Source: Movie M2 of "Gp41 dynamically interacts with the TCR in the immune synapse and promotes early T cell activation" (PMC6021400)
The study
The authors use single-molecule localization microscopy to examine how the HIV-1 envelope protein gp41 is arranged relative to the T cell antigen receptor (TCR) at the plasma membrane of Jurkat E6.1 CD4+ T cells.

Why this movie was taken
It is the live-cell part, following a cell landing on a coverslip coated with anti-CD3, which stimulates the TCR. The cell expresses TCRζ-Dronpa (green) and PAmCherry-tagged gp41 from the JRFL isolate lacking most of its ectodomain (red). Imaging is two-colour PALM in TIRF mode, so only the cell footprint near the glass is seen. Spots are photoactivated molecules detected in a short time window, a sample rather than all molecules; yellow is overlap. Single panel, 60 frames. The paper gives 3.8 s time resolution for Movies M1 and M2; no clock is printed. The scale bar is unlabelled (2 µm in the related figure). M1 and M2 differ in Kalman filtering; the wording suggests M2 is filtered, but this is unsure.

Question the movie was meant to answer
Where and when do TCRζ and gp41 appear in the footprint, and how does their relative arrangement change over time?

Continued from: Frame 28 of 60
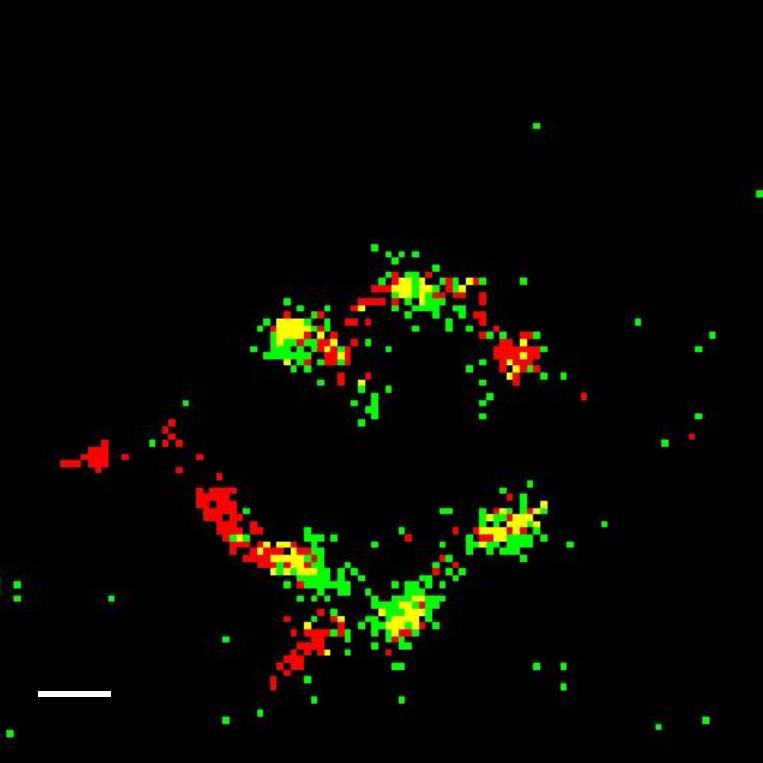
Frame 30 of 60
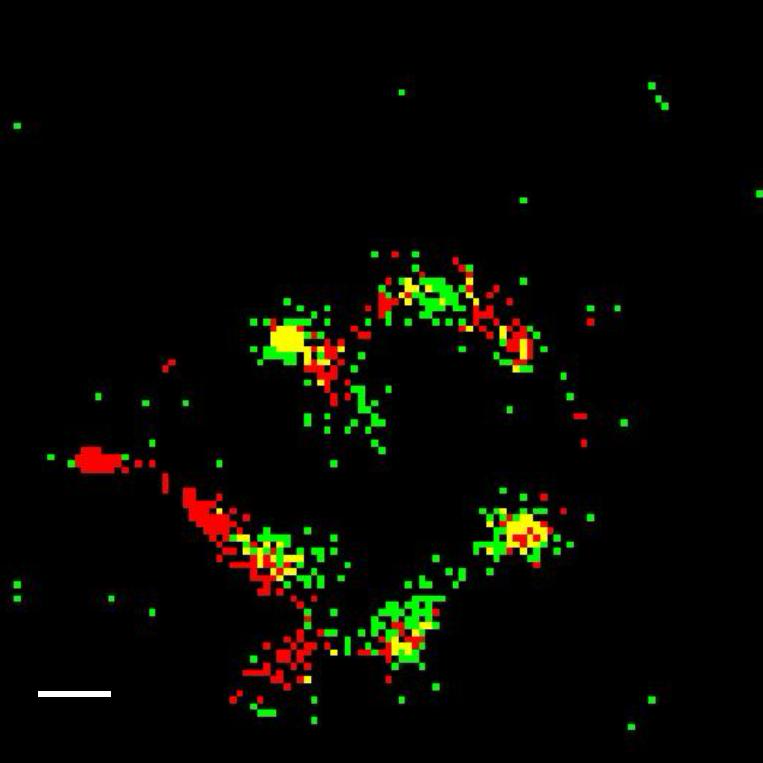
The contact is re-sorting TCRζ and gp41 along its lower edge, with gp41 outward and TCRζ inward. Over about 8 s, the lower cluster's mixed core shrinks toward its outer side and leaves TCRζ alone on the inward flank, so this core was not as steady as I described. In the lower-left cluster, gp41 gathers along the outer flank while the inward TCRζ scatters. Inward actin flow, which carries TCR microclusters inward at about 46 nm/s in Jurkat cells on fluid bilayers (PMC12936205), could contribute, but the clusters themselves do not clearly move inward; anti-CD3 fixed to glass should resist such transport.

Other sites differ. The upper-left mixed core tightens, and the right-hand one briefly becomes compact and more mixed before easing. The upper cluster becomes mostly TCRζ, while gp41 links it to the neighbouring patch, which shrinks but keeps a few shared positions.

Scattered TCRζ partly returns beside the inward strand, so interior withdrawal has paused. Outlying gp41 condenses at its outer end, whereas the second line broadens and loosens, perhaps a fold flattening.

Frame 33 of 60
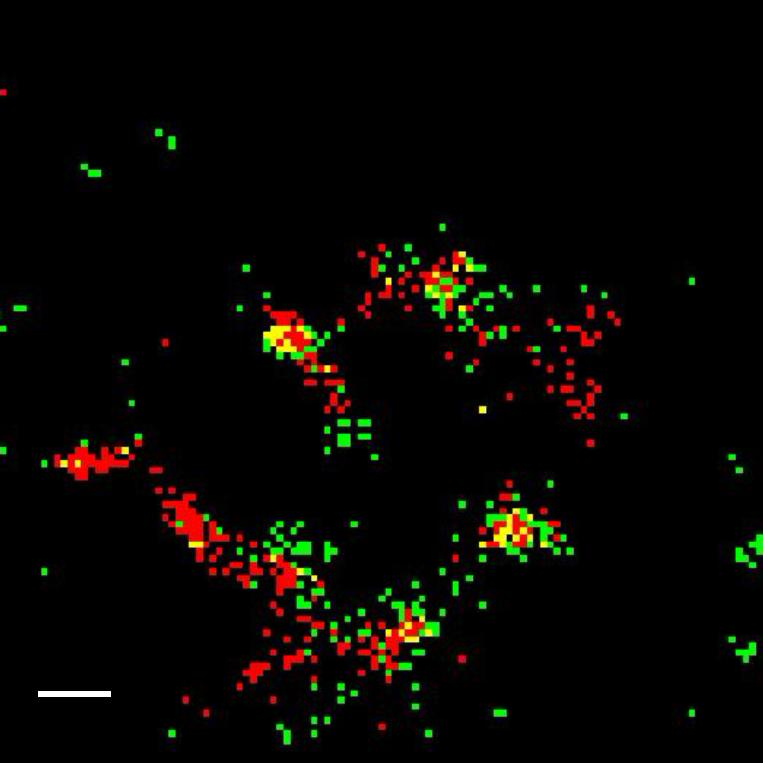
The contact is extending gp41 at its outer margin while its clusters lose shared positions. Over about 11 s, gp41 builds a cap on the outer side of the upper-left cluster, mostly in the first step, then replaces some of its mixed core as flanking TCRζ thins. gp41 also appears on the upper cluster's outer side before mixing with its TCRζ. Local delivery or lateral trapping could explain this; membrane pressing closer is less likely where TCRζ falls. TCRζ thins at all the major clusters together while gp41 across the cell does not fall, so Dronpa bleaching probably contributes to the loss of sharing.

The gp41 patch beside the upper cluster disperses within one step, and scattered gp41 then accumulates further outward with little TCRζ, widening the whole gp41 pattern from about 12 to 14 µm. Molecules could have spread there, but new margin touching down as the cell spreads is as plausible.

The lower-left cluster keeps gp41 outward and TCRζ inward, with less mixing between them. The lower cluster is less stably sorted: its core first remixes, then gp41 fills its outer flank while inward TCRζ thins. The right-hand core loosens. Outlying gp41 also loosens and gains a few shared positions, so its separation from TCRζ is not absolute.

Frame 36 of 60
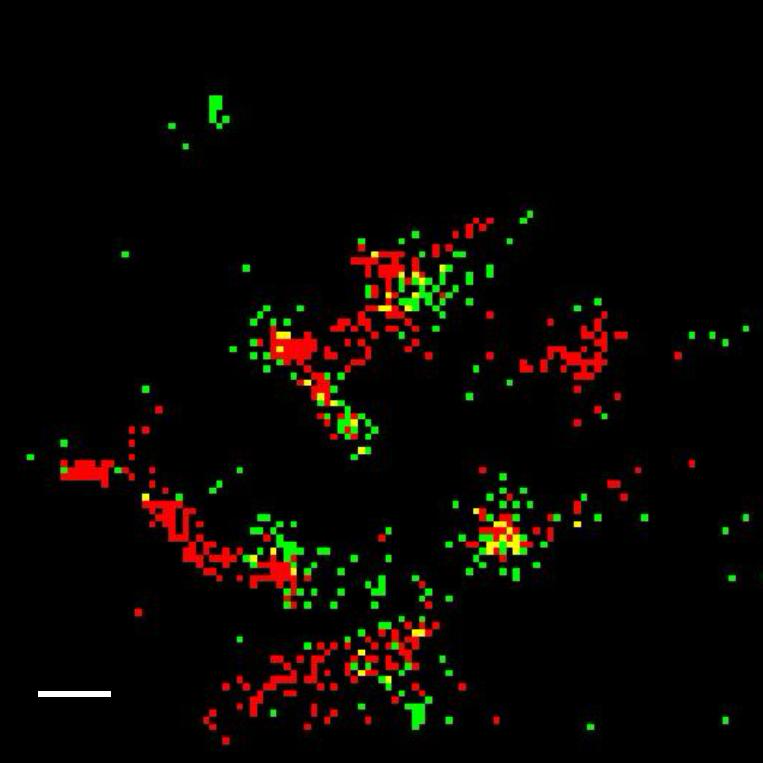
The contact is linking its upper sites with gp41-rich membrane while TCRζ and gp41 separate within them. Over about 11 s, gp41 bridges the upper-left and upper clusters, becoming most continuous midway and then broader and looser. The inward strand first thins, then refills and reaches the inward TCRζ cluster, where a few shared positions appear. Newly touching folds could explain both links, as could lateral gp41 movement.

The upper-left core loses most shared positions, mainly late. Dense gp41 remains, with the residual overlap and scattered TCRζ outward, so the outer gp41 cap I described was temporary. The upper cluster also polarises, with gp41 toward the bridge and TCRζ on the other side. Persistent gp41 argues against simple lift-off; TCRζ dispersal or uneven Dronpa detection is possible.

By contrast, the right-hand cluster keeps a mixed core within a TCRζ halo, while the lower cluster disperses. Scattered gp41 at the upper right condenses almost without TCRζ, again showing gp41 can gather independently.

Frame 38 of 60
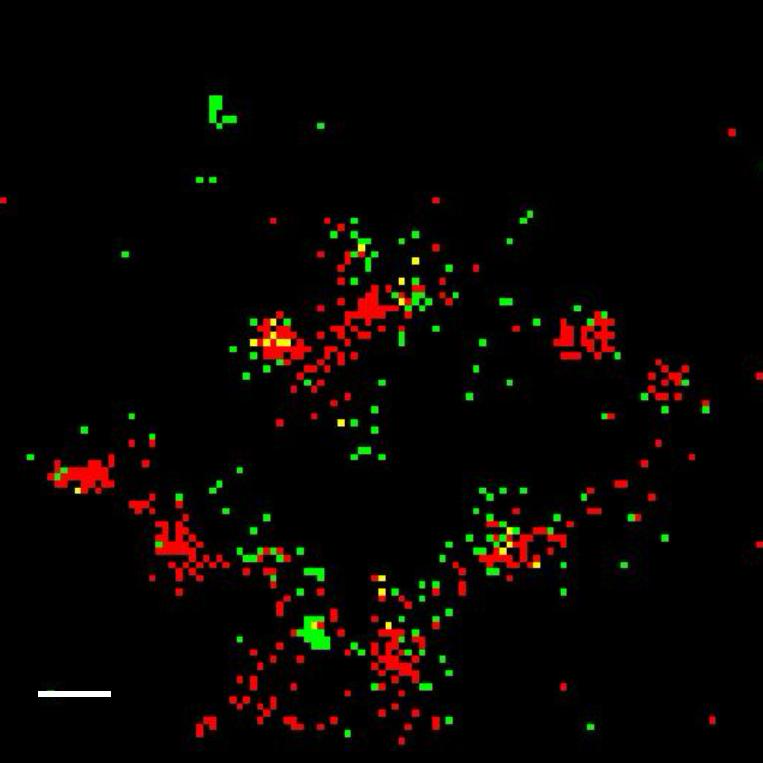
The contact is clearing its interior while its gp41-bearing margin moves outward. Over about 8 s, the inward strand loses both proteins, leaving scattered molecules, which favours membrane lift-off there. The lower-left cluster also breaks up, mostly in the second step. Meanwhile the gp41 pattern widens from about 14 to 16 µm, so the cell may still be spreading at its edge as its middle leaves the glass.

Between the lower-left and lower clusters, a compact TCRζ cluster appears within one step where little was detected, then enlarges slightly with only one clear shared position. Receptor capture by anti-CD3 on newly touching membrane, or delivery of a receptor-rich vesicle, could produce this; since most of it arrives in a single frame, a burst of repeated Dronpa blinking is also likely. gp41 meanwhile condenses in the lower cluster, so its dispersal was temporary.

The right-hand mixed core unmixes as gp41 extends outward and TCRζ remains mainly inward. Beyond the compacting upper-right gp41 patch, a second one forms with TCRζ at its edges, perhaps new margin touching down. The upper-left core regains only a few shared positions and stays mostly gp41.

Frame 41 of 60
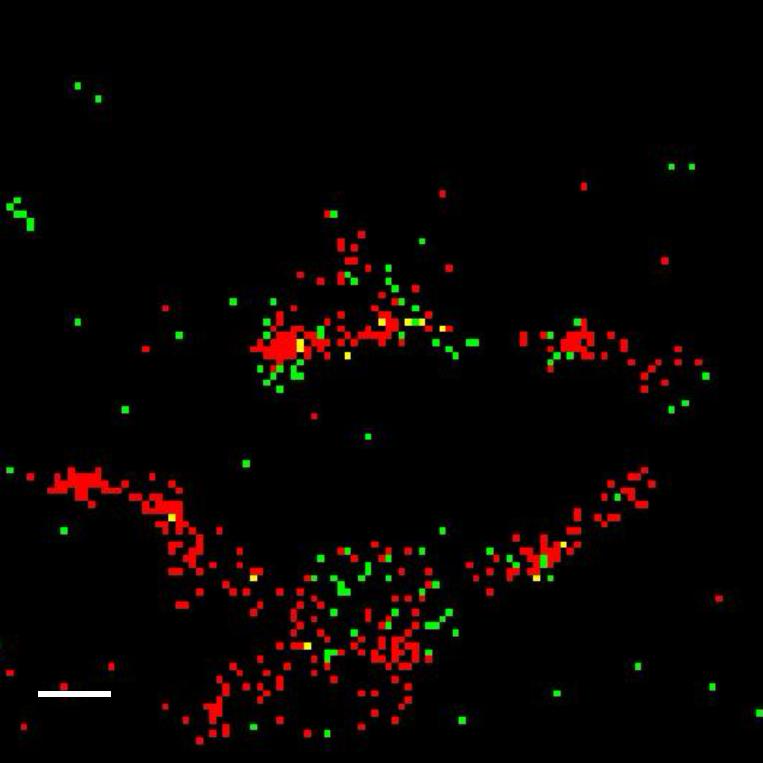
The contact is opening into a ring about 16 µm across, twice its width at the start, with gp41 linking along its margin while the interior empties. Over about 11 s, TCRζ and gp41 both nearly vanish from the middle, mostly in the first step, further supporting membrane lift-off there. The lower-left gp41 joins the outlying streak in a continuous arc, and gp41 at the right-hand cluster tightens into a band leading outward, both with little TCRζ. Ridges or folds pressing on the glass could produce these lines, as could lateral gp41 movement, and a spreading margin would carry both outward.

The compact TCRζ cluster receives almost no new detections and is gone by the end, so it was not a lasting anti-CD3-held site. gp41 and TCRζ now intermingle loosely around it with few shared positions. The end of a Dronpa blinking burst is the simplest explanation; receptor dispersal is possible.

The upper-left core is mostly gp41, with a few shared positions until the last step and TCRζ on its inward flank. Shared positions across the cell are now hardly more than random overlap would give. The second upper-right patch loosens, so any new margin there was weakly attached.

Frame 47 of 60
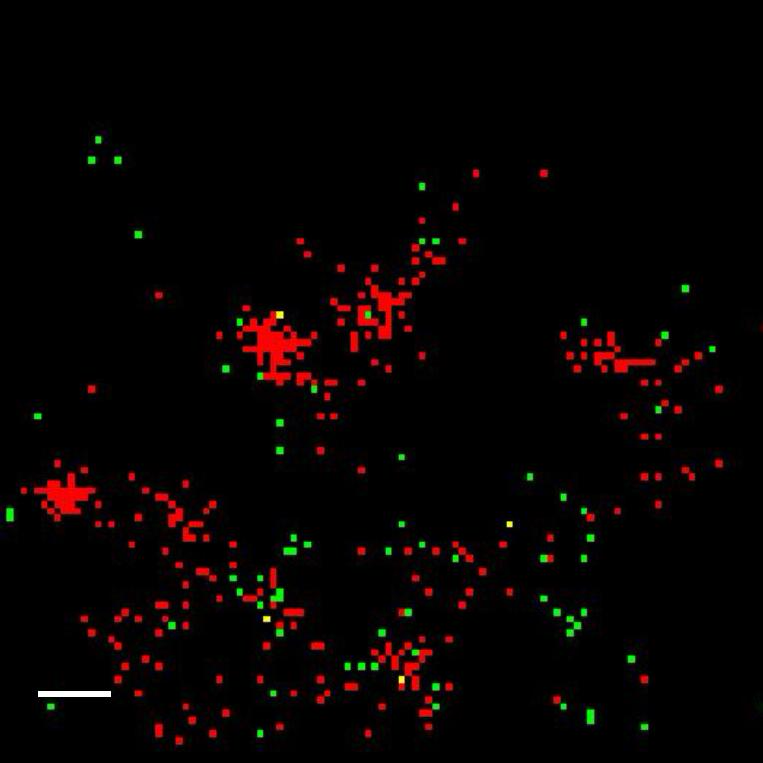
The contact retains dense gp41 at a few sites while TCRζ becomes scarce everywhere. Over about 23 s, the upper-left core briefly regains a few shared positions, then loses nearly all of them, and its inward TCRζ flank thins late. The upper cluster loses its TCRζ earlier; gp41 then forms a strand there and condenses. Because gp41 stays dense at both sites, selective TCRζ loss is likelier than lift-off. TCRζ has thinned across the whole contact, so Dronpa bleaching is the simplest cause, though receptor dispersal or internalisation (known after TCR triggering elsewhere) is possible. The few remaining shared positions are no more than random overlap would give, so they no longer show association.

The right-hand cluster changes differently. It keeps gp41 with a few TCRζ for most of the interval, then its gp41 scatters in the last two steps, so gp41 can also leave a site locally. Lower gp41 briefly condenses into a band, then breaks up, so the continuous arc I described was only temporary. The middle stays nearly empty. Outlying gp41 compacts at its outer end as its link inward loosens, perhaps a protrusion whose shaft is lifting.

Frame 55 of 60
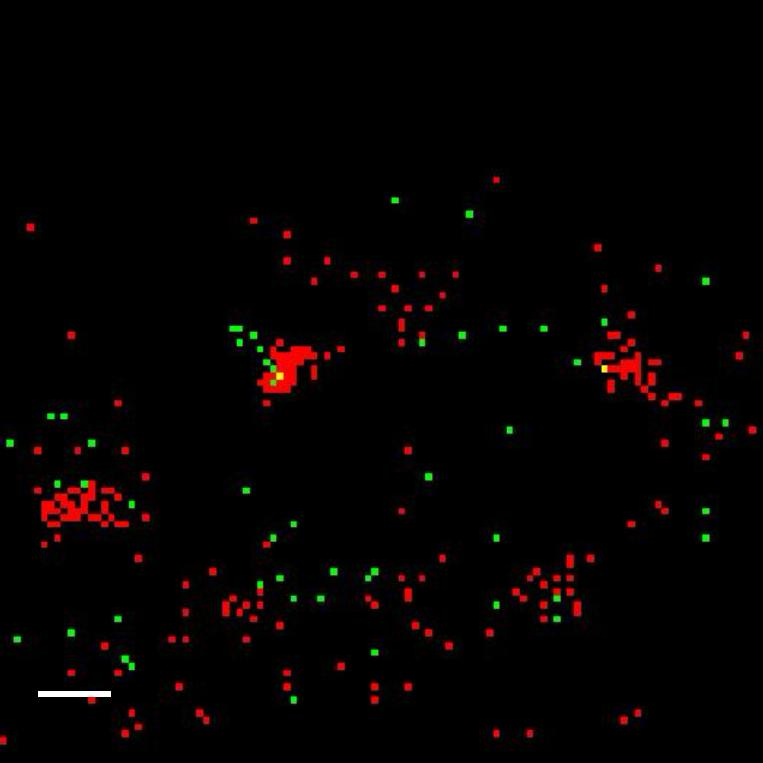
The contact is thinning to a few separate gp41-rich clusters while TCRζ stays sparse and rarely shares their positions. Over about 30 s, the upper-left gp41 cluster persists and compacts. A few shared positions return inside it, and a short TCRζ trail forms on its outer flank, so some receptors still reach or remain at this site. gp41 from the upper cluster condenses, links to this core, then disperses in the last step, probably as a transient membrane fold or by lateral movement.

The lower cluster breaks up and both proteins become scarcer along the lower edge, consistent with margin lifting or a depleted pool of activatable molecules. Depletion alone cannot explain the right-hand site, where TCRζ first gathers and thins, then gp41 returns, or the upper-right gp41 that recondenses.

The outlying gp41 loosens as its inward link refills, then gathers again after the link disappears. My earlier suggestion that the shaft was lifting was premature, though intermittent protrusion contact remains plausible.

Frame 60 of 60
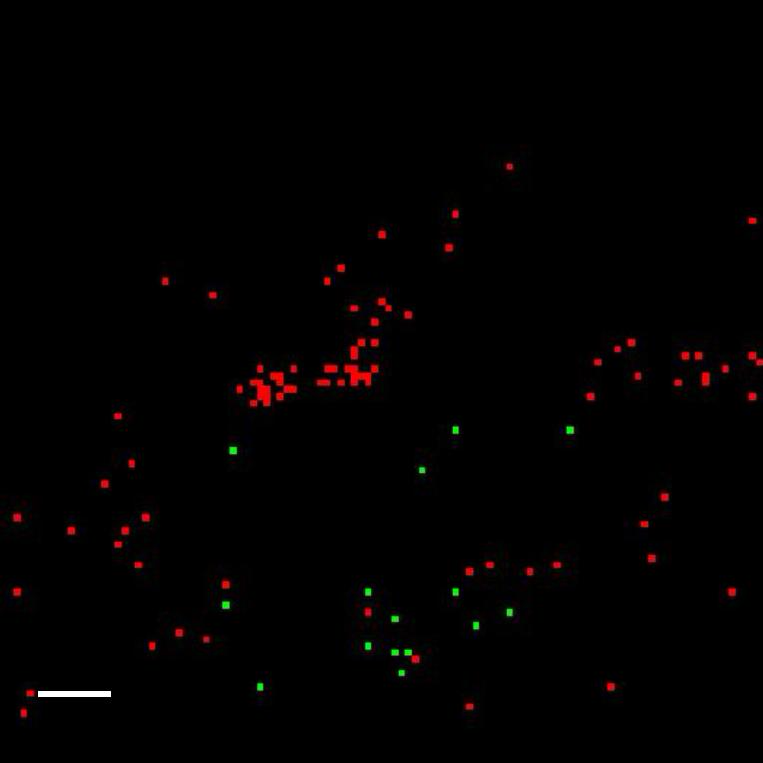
The contact keeps gp41 at two neighbouring upper sites while its detectable TCRζ stays at scattered molecules. Over about 19 s, the upper-left core loses its TCRζ trail and then its last shared positions, and its own gp41 thins and loosens in the later steps. gp41 from the upper cluster regathers into a strand and condenses beside this core, so the dispersal in the last note was brief. A recurring membrane fold or lateral trapping could explain its return, apparently without dense TCRζ.

TCRζ still gathers briefly beside gp41 at the right margin, and a few positions become shared at the lower edge before the last step, so association remains local and transient. The outlying gp41 stays compact, then scatters in the last two steps, perhaps as a protrusion lifts.

The final loss of both proteins is not evidence of detachment: the last frame adds no new detection of either protein and only repeats earlier positions, so sampling has ended rather than the cell having left.

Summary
Anti-CD3 on the glass binds the TCR complex; from other work, this triggers phosphorylation of TCRζ, microcluster formation and actin-driven spreading. Contact has already begun at time zero, with TCRζ and gp41 in patches across a footprint about 8 µm wide. By about 50 s both concentrate mainly in marginal clusters, some mixed and others dominated by one protein. These clusters repeatedly appear to mix and re-sort within 10–20 s, although sparse sampling blurs single steps. Mixing is most widespread at about 80–95 s, when nearly every major cluster has a shared core and sharing is about twice what random overlap within the patches would give.

From about 90 to 145 s the interior empties in steps, probably as membrane lifts, while the gp41 pattern widens from about 12 to 16 µm, probably as the margin spreads. gp41 often lies outward of TCRζ or forms bridges with little of it. TCRζ detections fall across the whole contact from about 95 s, to roughly a quarter by 150 s, while gp41 first rises and then declines slowly. gp41 persists at two upper sites until the end (224 s). Anti-CD3 anchoring, spreading, uneven adhesion and lateral movement could together produce this. Dronpa depletion limits reading of the TCRζ loss, and the last frame contains no new detections. No signalling was measured.

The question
The movie answers partly. TCRζ and gp41 appear together from frame 1, as neighbouring patches whose few shared positions are no more than random overlap predicts. They then occupy mainly marginal clusters, sharing cores most widely at frames 22–26 (80–95 s) after local, reversible mixing and sorting (frames 6–20). Later they separate: by frame 36 (133 s) shared positions have fallen to a third, by about frame 41 they no longer exceed random overlap, and gp41 often dominates its own zones. Near the end only scattered TCRζ remains, little of it at the gp41 clusters.

No lasting central TCRζ accumulation appears. The movie cannot show arrival order, because both proteins are present at the start. It cannot show binding, because each position spans about 0.2 µm and isolated detections stay on display for about 8 s (gp41) or 11 s (TCRζ), so the two need not have been there together. Movie M1 shows the same cell at finer resolution with fewer detections per frame, so it is not an independent repeat.

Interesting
First, gp41 occupies an outlying streak with almost no TCRζ (frames 8–55), joined to the lower-left cluster at frame 26. It could mark a protrusion or retraction fibre from which TCRζ is excluded. The separation is fairly certain; the structure is a guess. A membrane dye, an actin label and a tail-deleted gp41 would test it.

Second, TCRζ fades from the upper-left cluster while gp41 stays dense (frames 30–57). Receptor internalisation or dispersal could cause this, but TCRζ falls over the whole contact in the same period, so Dronpa depletion is the simpler explanation. The earlier mixing and sorting (frames 6–26), when TCRζ rose at some sites as it fell at others, is harder to dismiss this way. Swapping fluorophores, blocking endocytosis and imaging fixed cells at matched times would separate these.

Third, the whole pattern shifts steadily one way, both proteins alike while TCRζ is plentiful, by roughly 1 µm between frames 14 and 36 and about 2 µm over the movie, near 10 nm/s. TCR microclusters in Jurkat cells on fluid bilayers instead move toward the centre at about 46 nm/s (PMC12936205). No such inward flow is clear here, as expected if anti-CD3 fixed to glass holds receptors. The common shift could be the cell sliding, but stage drift is at least as good an explanation. Fiducial beads and single-molecule tracking would decide.

